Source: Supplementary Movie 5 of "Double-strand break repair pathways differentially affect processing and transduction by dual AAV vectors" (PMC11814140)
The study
The authors ask which host-cell factors affect what happens to AAV-delivered DNA (vector genomes) in the nucleus, including their joining end to end (concatenation) and expression. They use cultured human U2-OS cells and perturb DNA repair factors, for example with B02, a Rad51 inhibitor.

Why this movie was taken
It is one of three control movies (4-6), for comparison with B02-treated cells (1-3). The cells stably express LacI-mNeonGreen, a fluorescent protein that binds lacO sites. They were pretreated with DMSO for 8 h, then given AAV2 carrying 64 lacO repeats and a CMV-mScarlet cassette (1e6 vector genomes per cell) with DMSO. Only mNeonGreen is shown, in grey; LacI can mark a vector genome once it is uncoated and double-stranded. Single panel, maximum projection of a 10-micron spinning-disk stack, one frame every 6 min. Imaging is stated as 4-48 h after transduction, but the file has 330 frames (about 33 h at that interval), so its exact start and end are unsure. Movies were cropped and computationally stabilised on the nucleus, which can leave black edges. No clock or scale bar is visible in the frames supplied.

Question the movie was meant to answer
How does the LacI-mNeonGreen signal in the nucleus behave over time in control cells given the vector?

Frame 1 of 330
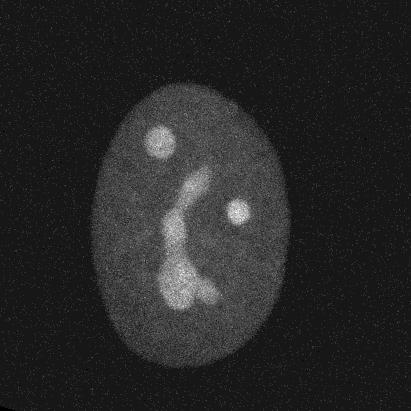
This is the interphase nucleus of one U2-OS cell, which carries a built-in detector for incoming viral DNA. LacI-mNeonGreen is held in the nucleus, where unbound protein wanders through the nucleoplasm and should gather into a spot only where it finds lacO repeats. AAV2 delivers single-stranded genomes inside capsids. From other work, these must reach the nucleus, uncoat and become double-stranded, by second-strand synthesis or annealing of complementary strands, before LacI can bind. The genomes may then circularise or join end to end with the help of the host's DNA repair machinery. With Rad51 uninhibited under DMSO, the movie asks when genomes become readable and how their spots then behave.

For now the reporter appears largely unoccupied by vector. LacI fills the smooth oval nucleus evenly, and the cytoplasm is nearly dark. The reporter also concentrates in two round bodies and a long, lobed one, whose size and shape fit nucleoli; this is probably nonspecific retention of LacI there rather than vector DNA, though no nucleolar marker confirms it. I see no compact, diffraction-sized focus in the nucleoplasm. Genomes could already be present but still encapsidated or single-stranded, or bind too little LacI to stand out above the free pool.

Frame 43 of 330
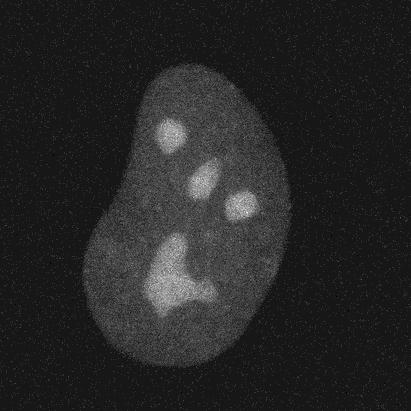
Over these roughly four hours the cell remodels its nucleus, but LacI still reports no clear sign of readable vector DNA. The nucleoplasmic pool stays diffuse, with no focus that persists above the noise. Genomes in this cell are therefore probably still encapsidated or single-stranded, or too few per site to detect, although the movie cannot say which.

The long lobed body divides in two. Its neck thins gradually for about three hours, then parts between frames 29 and 36, after which the freed piece shortens and rounds up. Nucleoli are known to behave as viscous, liquid-like condensates built around rDNA, so slow necking followed by retraction strengthens the nucleolar reading and argues against these bodies being vector clusters.

Meanwhile one flank of the nucleus becomes indented and stays that way. Cytoskeletal forces or a neighbouring cell probably press on the envelope, and that strain may have helped stretch the nucleolar neck.

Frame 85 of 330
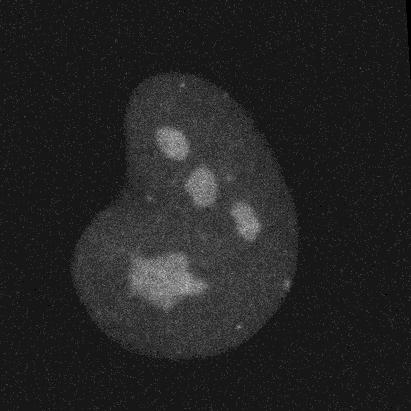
LacI now begins to report what is probably readable vector DNA. Faint compact foci emerge from about frame 57, and by frame 85 a handful stand out in the nucleoplasm, several close to the nuclear edge. Their staggered appearance suggests that genomes become accessible and double-stranded one by one rather than in a burst. With 64 lacO repeats, even one genome could gather enough LacI to show, so these spots need not be concatemers. LacI aggregates remain possible, though the foci's late onset favours vector.

The foci differ in mobility. One lies beside the middle nucleolus in successive views before a similar spot sits slightly away from it, while another holds its place at the envelope from frame 78 to 85, perhaps confined by peripheral chromatin. At this sampling, identities are tentative.

The envelope indentation deepens, making the nucleus kidney-shaped. The large nucleolus meanwhile draws in its long arm and broadens, again fitting a viscous condensate.

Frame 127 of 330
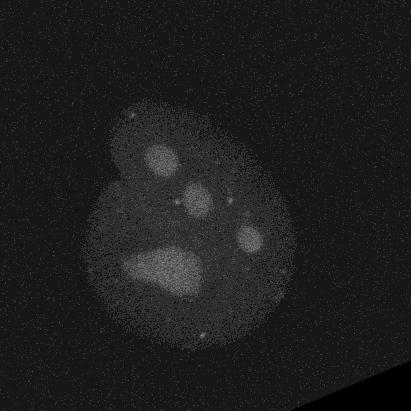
The LacI foci now behave as long-lived nuclear objects, which strengthens the case for readable vector DNA. Foci at the narrow pole and near the opposite envelope recur in most views over about four hours and keep roughly the same positions, so they are probably held by peripheral chromatin or crowding. Interior foci move more: one on the indented side of the middle nucleolus becomes clearer from frame 106 and ends close to the nucleolus, while another stays on its far side, briefly with a fainter companion. Their number remains at a handful, with no clear fusion, so concatenation can be neither shown nor excluded.

Free and nucleolar LacI both dim, probably through bleaching or reporter loss, so sharper foci need not mean more lacO DNA.

The nucleus shrinks in outline and its indentation tightens into a cleft, perhaps as the cell spreads less. The small nucleoli round up and the large one loses its points, as expected if surface tension shapes them while deforming forces ease.

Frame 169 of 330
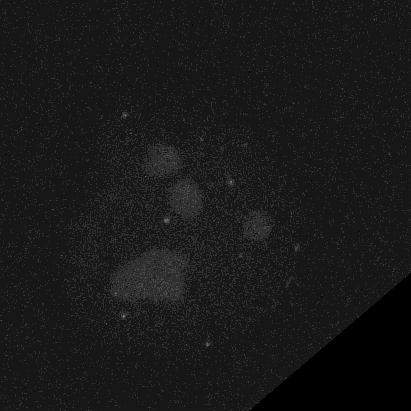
LacI now divides more sharply between a vanishing free pool and persisting foci. Nucleoplasmic and nucleolar signal falls steadily over these four hours until the nuclear edge is hard to trace, yet several foci hold up, and the one beside the middle nucleolus brightens from about frame 155. Bleaching alone should dim bound LacI too, so these sites may be gaining lacO DNA or LacI. Many vector genomes too weak to see could also be soaking up free LacI, or the cell may be making less.

About six foci are clear by frame 169, plus fainter candidates, though the darker background helps reveal them. One appears near the tip of the large nucleolus and later lies just off it. Beyond the middle nucleolus, two foci stay close from frame 141 to 155, then only one is evident. They may have joined, but fading or overlap in projection would look the same, and the survivor is not clearly brighter.

The envelope cleft opens out and the nucleoli broaden, probably as the nucleus flattens again.

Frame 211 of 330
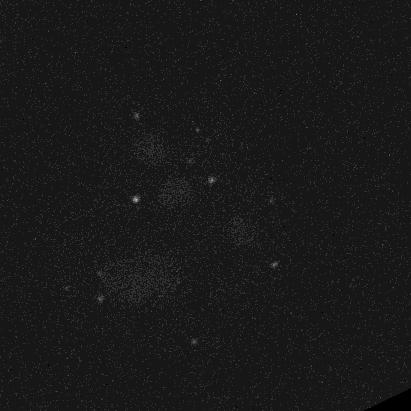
LacI now reads out individual foci that gain strength while its free pool runs down. Nucleoplasmic and nucleolar LacI fade almost into background, yet sites brighten at different times: the one beyond the middle nucleolus by frame 190, then the one on its opposite side and one near the isolated nucleolus around frame 204. Such staggered gains argue against a global imaging or display change and suggest that some sites recruit more LacI, probably by acquiring more readable lacO DNA through second-strand synthesis, clustering or concatenation. Brightness also fluctuates, the far-side focus dimming again by frame 211, so copy number cannot be inferred.

About seven foci are clear, plus several faint ones, though the darker nucleus helps reveal them. The focus that lay beside the middle nucleolus ends well clear of it, so it was not stably tethered there. Near the isolated nucleolus, two foci at frame 190 stay apart: the outer one persists and brightens, while the inner one draws up to the nucleolar edge and sinks toward the noise by about frame 195. Fusion therefore does not explain the brighter survivor.

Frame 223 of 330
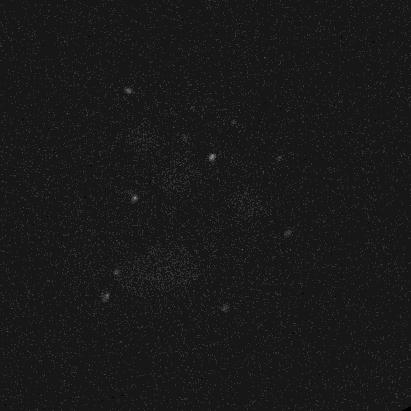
LacI stays on a stable set of long-lived sites, but how much signal each one carries goes up and down. The focus beyond the middle nucleolus regains strength from about frame 217 and peaks near frame 221, while the one on the opposite side weakens after frame 211 and recovers only partly. These opposite changes rule out a simple global display effect. Because they reverse, they also weaken my earlier suggestion that brightening mainly means added lacO DNA. LacI exchange, compaction of the vector DNA or movement in depth could contribute.

About seven clear foci persist, with no clear fusion. Two beside the tip of the large nucleolus stay separate at nearly the same spacing, so proximity alone has not joined them over this hour or so. Foci and nucleoli turn mostly together, which probably reflects rotation of the nucleus or residual drift more than directed vector transport. Nucleolar LacI keeps fading while the foci remain visible, as expected if most detectable reporter is now bound.

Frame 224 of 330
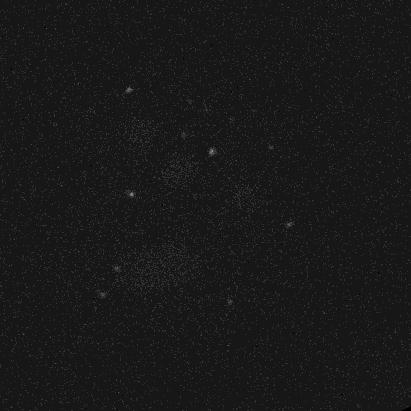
LacI shows no new step in vector processing over these six minutes. The same foci, about seven clear ones plus a few near the noise limit, remain occupied, with no convincing appearance, loss, fusion or splitting. The pair beside the tip of the large nucleolus stays separate, and the focus beyond the middle nucleolus is still the strongest. Small brightness differences elsewhere are within the usual flicker.

Foci and nucleoli on the side of the isolated nucleolus shift together, while those on the opposite side barely move. This fits a slight turn or deformation of the whole nucleus, or imperfect stabilisation, so it is not evidence that vector DNA is being transported. One faint focus beyond the isolated nucleolus seems to move somewhat further than its neighbours, perhaps because it is less confined, but one interval at this signal level cannot establish that.

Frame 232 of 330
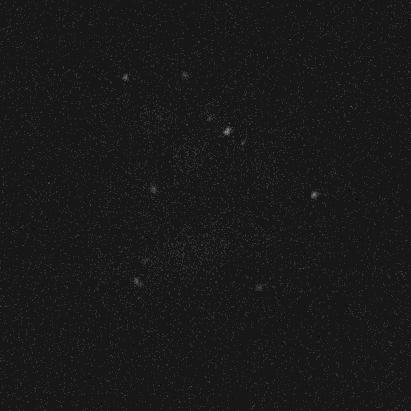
LacI now shows one lightly loaded site moving independently of the rest of the nucleus. A faint focus that began well away from the strong one beyond the middle nucleolus approaches it over these 48 minutes, with the largest step between frames 229 and 231. The gap narrows to less than a third, much more than the general turning of foci and nucleoli explains. This vector DNA is probably less confined by chromatin, but it stays separate from the strong focus at frame 232. Approach in projection may hide a gap in depth, so joining is not shown.

LacI at the site near the isolated nucleolus nearly doubles between frames 226 and 232, which the strong focus does not match, so this site has probably bound more reporter. The foci otherwise largely keep their arrangement as the nucleus rotates and deforms slightly. The pair by the large nucleolus draws a little closer without merging.

Nucleolar LacI becomes markedly weaker and less sharply bounded from about frame 229, while several foci stay bright. Continued depletion of weakly held reporter probably explains this; nucleolar remodelling is possible, but LacI alone cannot distinguish them.

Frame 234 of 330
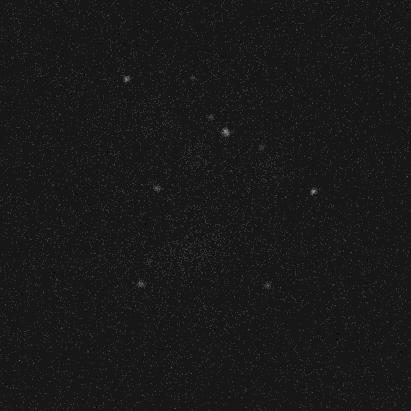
The mobile vector site does not join its stronger neighbour. It comes slightly closer at frame 233, then is more than twice as far away six minutes later, displaced toward the isolated nucleolus. The approach I described was therefore a transient encounter, at least in projection. Out-and-back movement fits loosely constrained diffusion better than steady directed transport, although two large steps cannot exclude active pulling. The site's elongated image at frame 232 may reflect movement while the stack was being acquired. If the two DNAs did touch, they were not stably linked.

The strong focus and the faint companion on its other side keep nearly constant spacing, so they probably share a chromatin environment or are tethered, while the mobile site is freer. A faint focus near the narrow end of the nucleus also shifts relative to its neighbour and dims, but this could be movement in depth. The weaker member of the pair by the large nucleolus sinks toward the noise, which does not show loss or fusion.

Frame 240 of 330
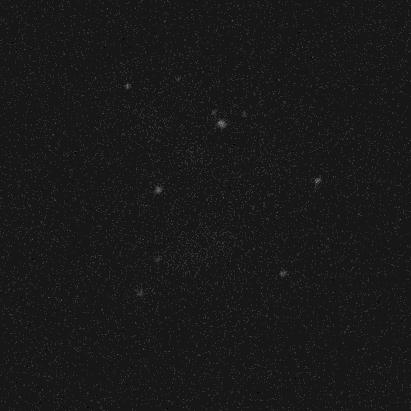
The mobile vector site goes through another transient encounter, which favours loosely confined diffusion over directed transport. It returns to within less than half its starting distance of the strong LacI focus by frame 236, retreats to nearly that starting distance by frame 238, then comes partway back on a different side. The two stay resolved, so repeated proximity in projection has not produced a stable link.

Correcting my last note, the faint companion's spacing is not fixed: it varies and ends about a third closer, so shared confinement is more plausible than a rigid tether. The pair by the large nucleolus separates by roughly half, and its weaker member is clear again at frame 240, so its earlier fading was not loss. The focus opposite the strong one also brightens modestly, within its earlier fluctuations.

Most other foci move as expected if the whole nucleus is turning slightly, or if residual stabilisation error remains. Nucleolar LacI stays faintly detectable.

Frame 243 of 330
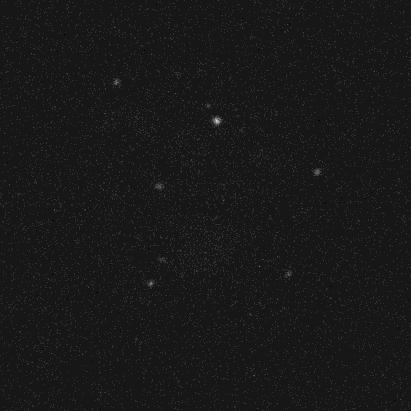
LacI builds up on the strong focus while the surrounding vector sites shift locally without joining it. The strong focus gains about two-thirds in total signal over these 18 minutes, rising at each frame, while the other bright sites change little. Because the whole signal rises, compaction alone does not explain it; added readable lacO DNA, more LacI on existing repeats or a local change in depth could. Both faint neighbours remain, so it is not evidence that they fused with it.

The nearer flanking site moves slightly closer, then ends about a quarter farther away than at frame 240. The farther one keeps a similar distance until frame 242, then probably swings partway around the strong focus, though it is close to the noise by frame 243. The other foci do not make a matching turn, so this is probably local motion in loosely confining chromatin.

The pair by the large nucleolus closes by about a third, largely reversing its recent separation. Its outer member flares at frame 241, fades at once and partly recovers, too fast and reversible for a simple gain of genomes.

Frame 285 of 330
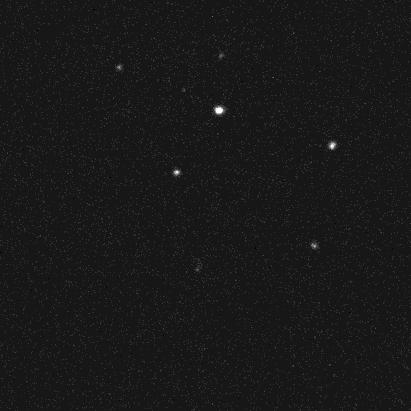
LacI now loads more heavily onto most vector sites while its nucleolar and free signal falls into background. The strong focus changes little until frame 257, then nearly doubles by frame 264 and stays bright for about two hours. The site once near the isolated nucleolus gains first, by frame 250, and roughly triples by frame 270. The inner site between the strong focus and the large nucleolus and several outer sites also gain about two- to fourfold. Gains this widespread probably share a cause, such as LacI supply or depth, but their timing differs and the pair by the large nucleolus does not gain. Added readable lacO DNA at individual sites, through second-strand synthesis, copying or unseen genomes joining, therefore remains likely; with another repressor-based tag in U2-OS cells, released AAV genomes did not brighten over time [PMC12178803]. Not every gain lasts: the outermost site loses over a third after about frame 272. The strong focus did not visibly absorb its companions, since faint sites still flank it after its jump.

The pair by the large nucleolus closes to about a third of its spacing by frame 257 and stays together as one dim, elongated signal, then fades. This could be clustering or linkage, but the signal does not brighten, and overlap in projection is possible.

The site once near the isolated nucleolus shifts abruptly outward between frames 272 and 273, suggesting local chromatin movement or nuclear deformation.

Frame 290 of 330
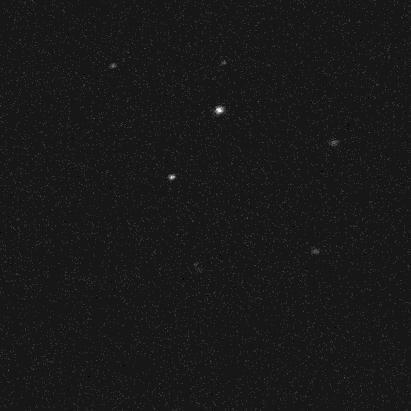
LacI signal dims at every clear vector site, most of all at one, so a shared cause is more likely than local release. The more distant of the strong focus's two bright neighbours stays bright through frame 287, then loses about 70% of its signal by frame 290, leaving a faint spot. Over the same frames the strong focus and the outer sites fall by about a third and the nearer neighbour by about a fifth. A focus shift or tilt of the nucleus would dim sites unequally according to their depth, whereas LacI release or decompaction would have to strike well-separated sites together. An extra loss at the distant site cannot be excluded, and the site is still detectable.

Several foci are also stretched in the same direction in the last frame, as expected if the nucleus moved while the stack was acquired.

No foci visibly join. The nearer neighbour moves slightly away from the strong focus, mostly between frames 287 and 289, consistent with mild local chromatin movement. One flanking companion flickers at the noise limit, and the dim signal by the large nucleolus barely persists.

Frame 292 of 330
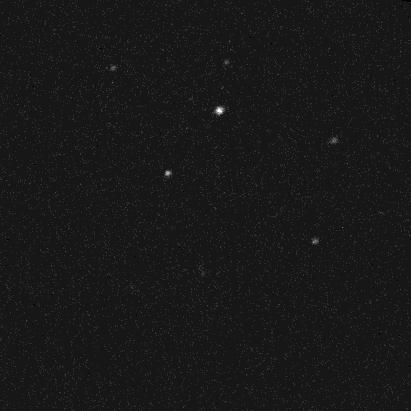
LacI stays on the same vector sites over these twelve minutes, with no convincing gain, loss or joining. The shared dimming reaches its low point at frame 291, when the distant neighbour is close to the noise, the strong focus has lost about 40% of its frame 290 signal and the outermost site on the distant side is hardly affected. At frame 292 the strong focus, the distant neighbour and the outer site opposite it rebound together, each roughly doubling, though none is yet back to its brightness before the dip. Because the distant neighbour follows the others down and up, a shift in focus, nuclear depth or tilt best explains its drop, and LacI release need not be invoked.

Small local movements continue. The nearer bright neighbour swings slightly around the strong focus at almost constant distance, while several outer foci turn slightly the other way. The outermost focus on the distant side moves a few percent closer to the strong one and looks more compact. These opposing shifts exceed a simple turn of the whole nucleus and probably reflect chromatin or nuclear deformation, with depth changes contributing.

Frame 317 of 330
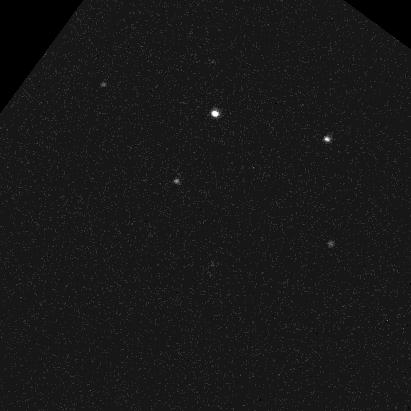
LacI signal returns across the vector sites, which confirms that the earlier dimming was mostly a shared, temporary change in depth or focus. The distant site and the strong focus climb together and by frame 294 stand at about 80% and over 95% of their brightness before the dip; the nearer neighbour and the outer site opposite recover to about three-quarters. The distant site then fluctuates and at frame 317 is compact and second only to the strong focus. Its vector DNA therefore probably stayed in place throughout.

After recovery the signal declines slowly: the strong focus loses about a sixth by frame 317, its nearer neighbour about a third, and one flanking companion sinks into noise. Bleaching or falling reporter supply probably contributes, although unequal losses also allow site-specific LacI exchange or DNA compaction. No focus visibly joins another, so nothing here shows concatenation.

Most foci drift the same way around the strong one, and the progressively tilting image border suggests stabilisation is countering a larger turn of the nucleus or cell. The distant site turns less and one outer site ends about 8% farther out, probably through nuclear deformation.

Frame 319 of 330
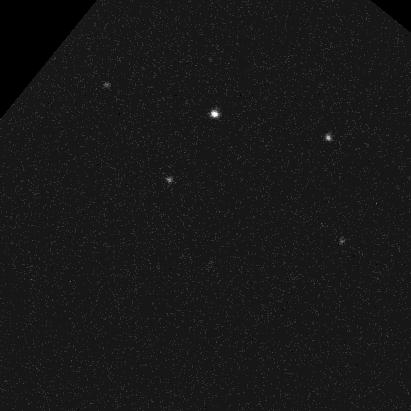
LacI shows no convincing new step in vector processing over these 12 minutes. The strong focus and four other clear sites stay occupied and separate, so they give no sign of joining. The distant site weakens by about a sixth while its nearer neighbour changes little, a shift no larger than its usual fluctuation, so it does not show loss of LacI or of genomes. The companion at the noise limit is still detectable at frame 318 but barely so at frame 319.

The vector sites mainly report nuclear deformation. Between frames 318 and 319, the nearer neighbour and the outermost site on the distant site's side move in opposite directions, widening their spacing by about a tenth, while the strong focus and the distant site shift little relative to each other. A rigid turn of the nucleus cannot produce this. Chromatin probably stretched or sheared unevenly as the nucleus changed shape, although tilt or local motion in depth could contribute.

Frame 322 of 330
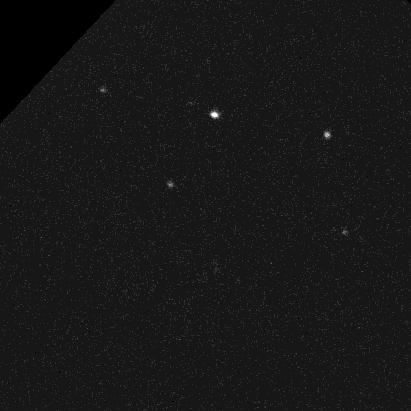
Vector DNA mostly rides with the nucleus here, and LacI shows no convincing step in genome processing. Relative to the strong focus, the other clear sites turn the same way by only two or three degrees. The image border meanwhile tilts the opposite way, so stabilisation is probably cancelling part of a larger turn of the nucleus or cell.

Some deformation is superimposed: the outermost site on the distant site's side moves about 5% closer to the distant site. The wider spacing between that outermost site and the nearer neighbour largely persists, so the earlier stretch was not simply a one-frame wobble.

The distant site stops weakening and is slightly stronger by frame 322, again within its usual fluctuation. LacI remains barely detectable near the strong focus, probably at its companion, so the fading at frame 319 did not establish loss. A fainter, diffuse patch far from the strong focus turns with the others and lies where the closed-up pair by the large nucleolus was last seen, so it is probably that pair's remnant, weakly bound or loosely packed vector DNA rather than noise. No sites join.

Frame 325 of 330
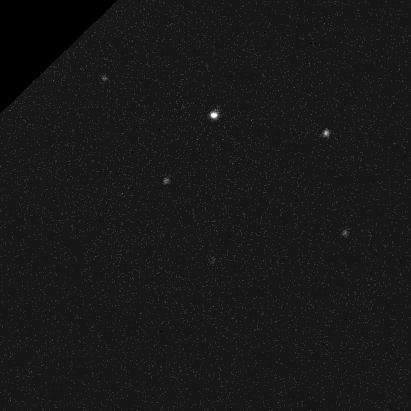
The nucleus flexes briefly while its vector sites stay separate, so LacI again shows no step in genome processing. The distant site and the outer site on the opposite side of the strong focus spread about 3% farther apart by frame 324, then return to their original spacing at frame 325. That recoil suggests elastic deformation of the chromatin or envelope, though tilt could contribute.

The recoil comes with an uneven turn. The opposite outer site swings about six degrees around the strong focus and the nearer neighbour three or four, while the two sites on the distant side barely turn. The image border tilts the same way by about three degrees, so stabilisation may add to the turn, but it cannot explain the difference.

LacI in the diffuse patch far from the strong focus looks more compact from frame 324, which strengthens the case for a weakly loaded vector site. The strong focus's companion sinks into noise again by frame 325, within its usual flicker.

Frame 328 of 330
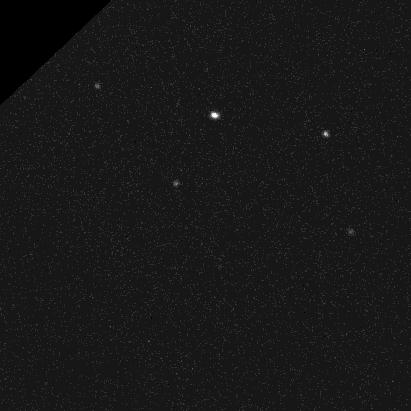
The nucleus probably keeps flexing unevenly and carries its vector sites with it, while LacI shows no new step in genome processing. The outer site opposite the distant one swings about nine degrees around the strong focus between frames 326 and 327, then recovers less than half by frame 328. The nearer neighbour pulls roughly a tenth closer to the strong focus at frame 326, moves partly back out, and turns about seven degrees the same way overall. The two sites on the distant side hardly turn, and the image border keeps nearly the same tilt, so stabilisation cannot explain this shear. Chromatin on one side of the nucleus is probably more strained or mobile, although nuclear tilt could contribute.

LacI at the outermost site on the distant side weakens modestly, and the diffuse patch fades to the noise limit at frame 327 before faintly reappearing. Depth changes or LacI exchange could cause both, so vector loss is not shown. No sites join.

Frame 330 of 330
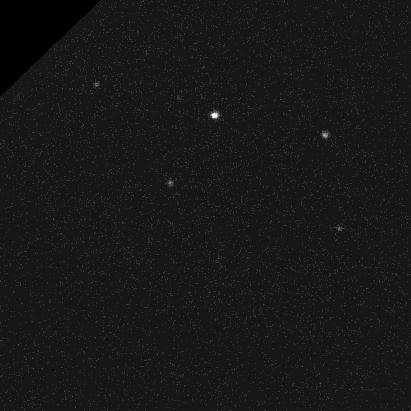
The movie ends with LacI still bound at five separate, clear vector sites and no visible step in genome processing. The nucleus flexes again: the distant site and the outer site opposite it spread about 3% apart at frame 329 and return by frame 330, much like the earlier recoil. The outermost site on the distant side instead creeps about 6% closer to both the distant site and the strong focus over two intervals, while the nearer neighbour swings roughly four degrees outward. The border's tilt hardly changes, so local chromatin deformation or nuclear tilt is more likely than stabilisation.

LacI at the clear sites changes only within its usual scatter, and the diffuse patch is barely above the noise. A faint spot beside the strong focus at frame 330 may be its companion.

Across the movie, the LacI signal in this control nucleus goes from a diffuse pool to a few long-lived, fluctuating foci. Most of these gained signal together about six hours before the end and have since declined slowly, the strong focus by about 30% and the others by half or more. Those foci probably mark accessible double-stranded vector DNA, but concatenation is neither shown nor excluded.

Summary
This U2-OS nucleus reports incoming AAV DNA through LacI-mNeonGreen, which should gather on lacO repeats once a genome is uncoated and double-stranded. Times run from the first frame. For about 5 h, LacI fills the nucleoplasm and probable nucleoli with no clear focus, while the long nucleolus splits at about 3 h. Faint foci appear from about 5.6 h (frame 57), and a handful are clear by 8.4 h (frame 85). Free and nucleolar LacI roughly halve by 12 h and are almost at background by 21 h, while about seven foci persist and brighten at staggered times. Around 23 h, one faint site repeatedly approaches a stronger focus without joining it. That focus doubles twice, near 24 h (frames 238-244) and 26 h (frames 257-264), as most other sites also gain, then all decline slowly. All but one of the clear sites dim and recover together around frames 288-294, probably a change in depth or focus. A pair near the large nucleolus closes into one signal that fades to a faint remnant. At 32.9 h, five clear sites remain. Most sites move with the turning, flexing nucleus, so host chromatin or crowding probably confines them.

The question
The movie answers partly. In this control nucleus, LacI changes from a diffuse, nucleolus-enriched pool (frame 1) to a handful of foci (frames 57-85), then about seven on a depleted background (frame 211). It ends as one very bright focus and four weaker ones (frames 317-330). The foci last for hours, fluctuate and stay mostly separate; their gains are partly staggered and partly shared. Two companion control nuclei (Movies 4 and 6) show the same loss of diffuse LacI as foci brighten, and so does one B02-treated nucleus (Movie 1), so the sequence is not peculiar to this cell. Readable genomes are likely, and growing foci are compatible with concatenation, but copy number, joining and expression are not shown. Single cells, uncertain timing relative to transduction and no vector-free control mean that no Rad51 effect can be inferred.

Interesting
1. Free and nucleolar LacI nearly vanish, yet the visible foci at their brightest hold only about 2% of the starting projected signal. Unseen lacO DNA, bleaching or reduced synthesis must account for most of the loss. In control Movie 6 the diffuse pool first doubles, then falls by over 90% in about 4 h as foci brighten, so steady bleaching alone is unlikely there. Image vector lacking lacO and unexposed cells, measure total LacI in summed stacks, and release bound LacI with IPTG.

2. The strong focus doubles at frames 238-244 and again at 257-264 while its faint neighbours remain visible. Unseen genomes may join it or its DNA may be copied; released AAV genomes carrying another repressor tag did not brighten over time [PMC12178803]. The gains are clear, although the display saturates from about frame 257; the cause is a guess, since other sites also gain around the second. Test with unsaturated 3D stacks, a second DNA tag and counting of genomes per focus.

3. A mobile site nears the strong focus at frames 231-233 and again at 236, retreating each time. Proximity may be insufficient for joining, perhaps needing suitable ends or repair factors. Separation is clear; contact is uncertain. Test with two-colour operator vectors tracked in 3D, then long-read sequencing for mixed concatemers, with and without B02.

